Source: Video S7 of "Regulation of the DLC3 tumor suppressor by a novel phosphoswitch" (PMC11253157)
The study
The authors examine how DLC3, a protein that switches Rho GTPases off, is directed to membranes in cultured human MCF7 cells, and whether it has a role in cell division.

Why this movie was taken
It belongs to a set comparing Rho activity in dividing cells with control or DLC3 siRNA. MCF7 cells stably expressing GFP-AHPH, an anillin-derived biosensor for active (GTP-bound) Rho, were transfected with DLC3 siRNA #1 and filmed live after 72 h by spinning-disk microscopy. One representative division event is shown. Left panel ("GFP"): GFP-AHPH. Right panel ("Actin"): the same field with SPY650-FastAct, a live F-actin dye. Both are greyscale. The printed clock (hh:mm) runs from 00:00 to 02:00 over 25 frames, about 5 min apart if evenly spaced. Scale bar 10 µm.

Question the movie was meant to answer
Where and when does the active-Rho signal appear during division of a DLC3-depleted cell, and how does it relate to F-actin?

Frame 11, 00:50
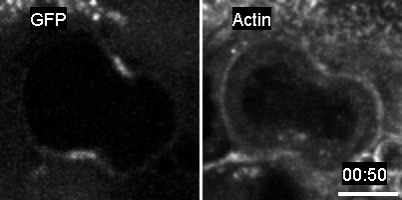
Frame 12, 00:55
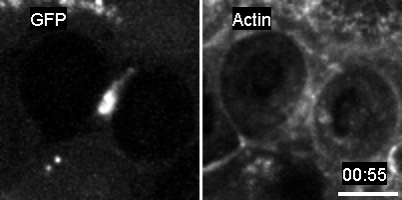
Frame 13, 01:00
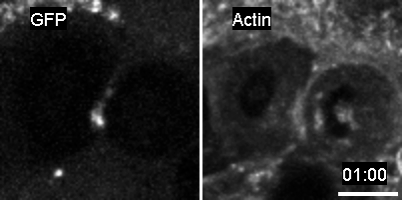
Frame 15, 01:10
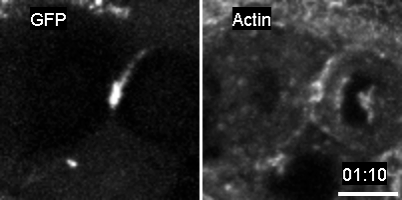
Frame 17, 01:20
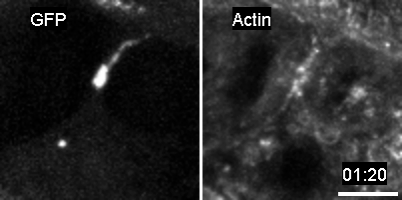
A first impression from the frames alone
The long-lived Rho focus may partly belong to the wedging neighbour and not only to the daughters. Seen: the dividing cell's interior is darker in GFP-AHPH than the lower and upper neighbours, yet one of the brightest sensor structures in the movie sits where its daughters meet. The lower neighbour points into the cleft from 00:55, and at 01:25-01:35 a faint thread joins its tip to the focus. At 00:50 both equatorial bars also face sensor-containing neighbours. Known: in other epithelia, neighbours of a dividing cell can assemble actomyosin beside the furrow. Inference: part of the persistent signal could be Rho activated, or sensor trapped, in a neighbour's membrane pinched near the midbody. That would change how prolonged Rho after DLC3 loss is read. The simpler alternative is that a low-expressing cell concentrates its sensor at its own midbody.

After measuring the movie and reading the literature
Midbody Rho signal probably belongs to the daughters
A sensor-filled neighbouring cell does poke between the two new daughter cells and is joined to the bright Rho spot by a faint thread, but all five dividing cells viewed make such a spot and two of two furrow sides facing sensor-dark cells are bright, so the spot is probably mostly the daughters' own; a neighbour's share, and any effect on how long the spot lasts, is untested.

Whose Rho signal is seen between the daughters of a DLC3-depleted MCF7 cell? The deciding test, sensor in only the dividing cell or only its neighbours, cannot be run on these movies, and no cell among five had every neighbour proved sensor-free. The answer is therefore a weighing of evidence.

The geometry is real, in one cell. The dividing interior is nearly black (2-3 grey units at 00:50) and two neighbours read 22-29. The lower neighbour forms a wedge in the cleft from 00:55, and a faint thread joins it to the focus from 01:25 to 02:00, at about 13-20 against 3-7 beside it. Fig. 4C identifies the cell as siDLC3 #1.

Most of the focus is probably the daughters' own. All 5 of 5 cells viewed make a focus between the daughters; 2 of 2 furrow sides facing sensor-dark cells are bright; and in 2 of 2 tubulin movies the focus sits on the midbody. In this cell a metaphase ring stands out where it faces a sensor-poor cell, in 5 of 5 frames, and is little above a sensor-containing neighbour at the left. The focus also moves far from the wedge tip along the daughter boundary.

Several results go the other way. The interior is no brighter than a sensor-poor cell, which might itself supply that piece of ring. The ring is brightest beside some sensor-containing neighbours. GFP lies on the neighbour side of actin at 2 of 2 bars here and on the inner side at 2 of 2 dark-facing bars, as a neighbour share would predict; a channel shift of about a pixel confounds this, and the remainder, 0.13-0.27 um, is not resolvable. The strong focus lasts at least 65 min here but only about 10 min by eye in the two actin-stained comparison cells, although one tubulin cell holds a fading focus for roughly an hour. An equally bright, equally lasting focus without neighbour sensor was therefore not shown.

The thread may be a sliver of neighbour or the daughters' own interface; one plane or projection does not tell. Cause and any effect on DLC3-dependent duration are untested.

The paper reads the signal as midbody Rho, and its passages, Fig. 4 and Fig. S4 do not raise neighbours. Neighbour participation in epithelial cytokinesis is known in flies and frogs; two relevant frog papers could not be opened. What is new is a descriptive note on one cell.

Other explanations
A. Active Rho in a neighbour contributes measurably (about 17%). For: (a)-(d) above; the tail follows the right daughter/upper neighbour border at 01:25-01:40. Raw offsets: 1.5 and 1.6 px to the neighbour side in the main movie; to the cell-interior side at both dark-facing bars (mmc7 1.6 px, mmc9 1.7 px); outward at the bright-facing mmc7 bar (1.8 px, interval nearly reaching 0); undetermined at the mmc9 right bar. This pattern is the one A predicts, but a rightward channel shift also predicts it: the main-movie ring gives 0.9-1.2 px, and the control ring fits were unstable. After correction the main bars keep roughly 0.7-1.6 px (0.13-0.27 um), at or below the optical limit. Against: bright dark-facing furrows in 2 of 2 sides, midbody tubulin overlap.
B. Sensor only trapped in a pinched neighbour tip (about 5% as main source of the focus): passive cytoplasm of about 24 cannot explain 255. Could explain the thread.
C. Thread is the daughters' own interface sensor (about 30%): it overlies daughter-daughter actin in the same frames. Against: continuous with the wedge.
D. Overlap in depth: possible for the thread's apparent connection; not tested, no z-stack.

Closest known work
Nearest opened: PMC11253157 (source), same focus, read as midbody Rho, neighbour not considered in passages read. Nearest on neighbours: PMC6259594 (opened in part), a review: fly-notum neighbours accumulate myosin II at the ingressing junction; Xenopus junctions are stabilised there. Same idea of neighbour participation; differs in tissue, in marker and in stage. PMC11772804 (opened in part) cites Herszterg 2013, Wang 2018 and Landino on neighbours in epithelial cytokinesis; those were seen only as citations. PMC12353914 (Landino) and PMC5884674 (Higashi 2016) could not be opened. Left as new: only a descriptive note, one cell with a sensor-containing thread between MCF7 daughters reaching the focus.

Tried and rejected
Mean focus intensity for ownership: pixels clip. Bar-to-actin offset: favours a neighbour share in direction, but confounded by channel shift and sub-resolution. Pole-versus-equator redistribution: first attempt failed, second gave uneven masks (areas 11,273, 14,962 and 13,262 px); not used, so sensor redistribution is untested. A sensor budget (bars 27k, focus 76k above different local backgrounds, one plane or projection) does not tell the source. Thread widths were noisy and some rows picked puncta or noise. No duplicate frames flagged.

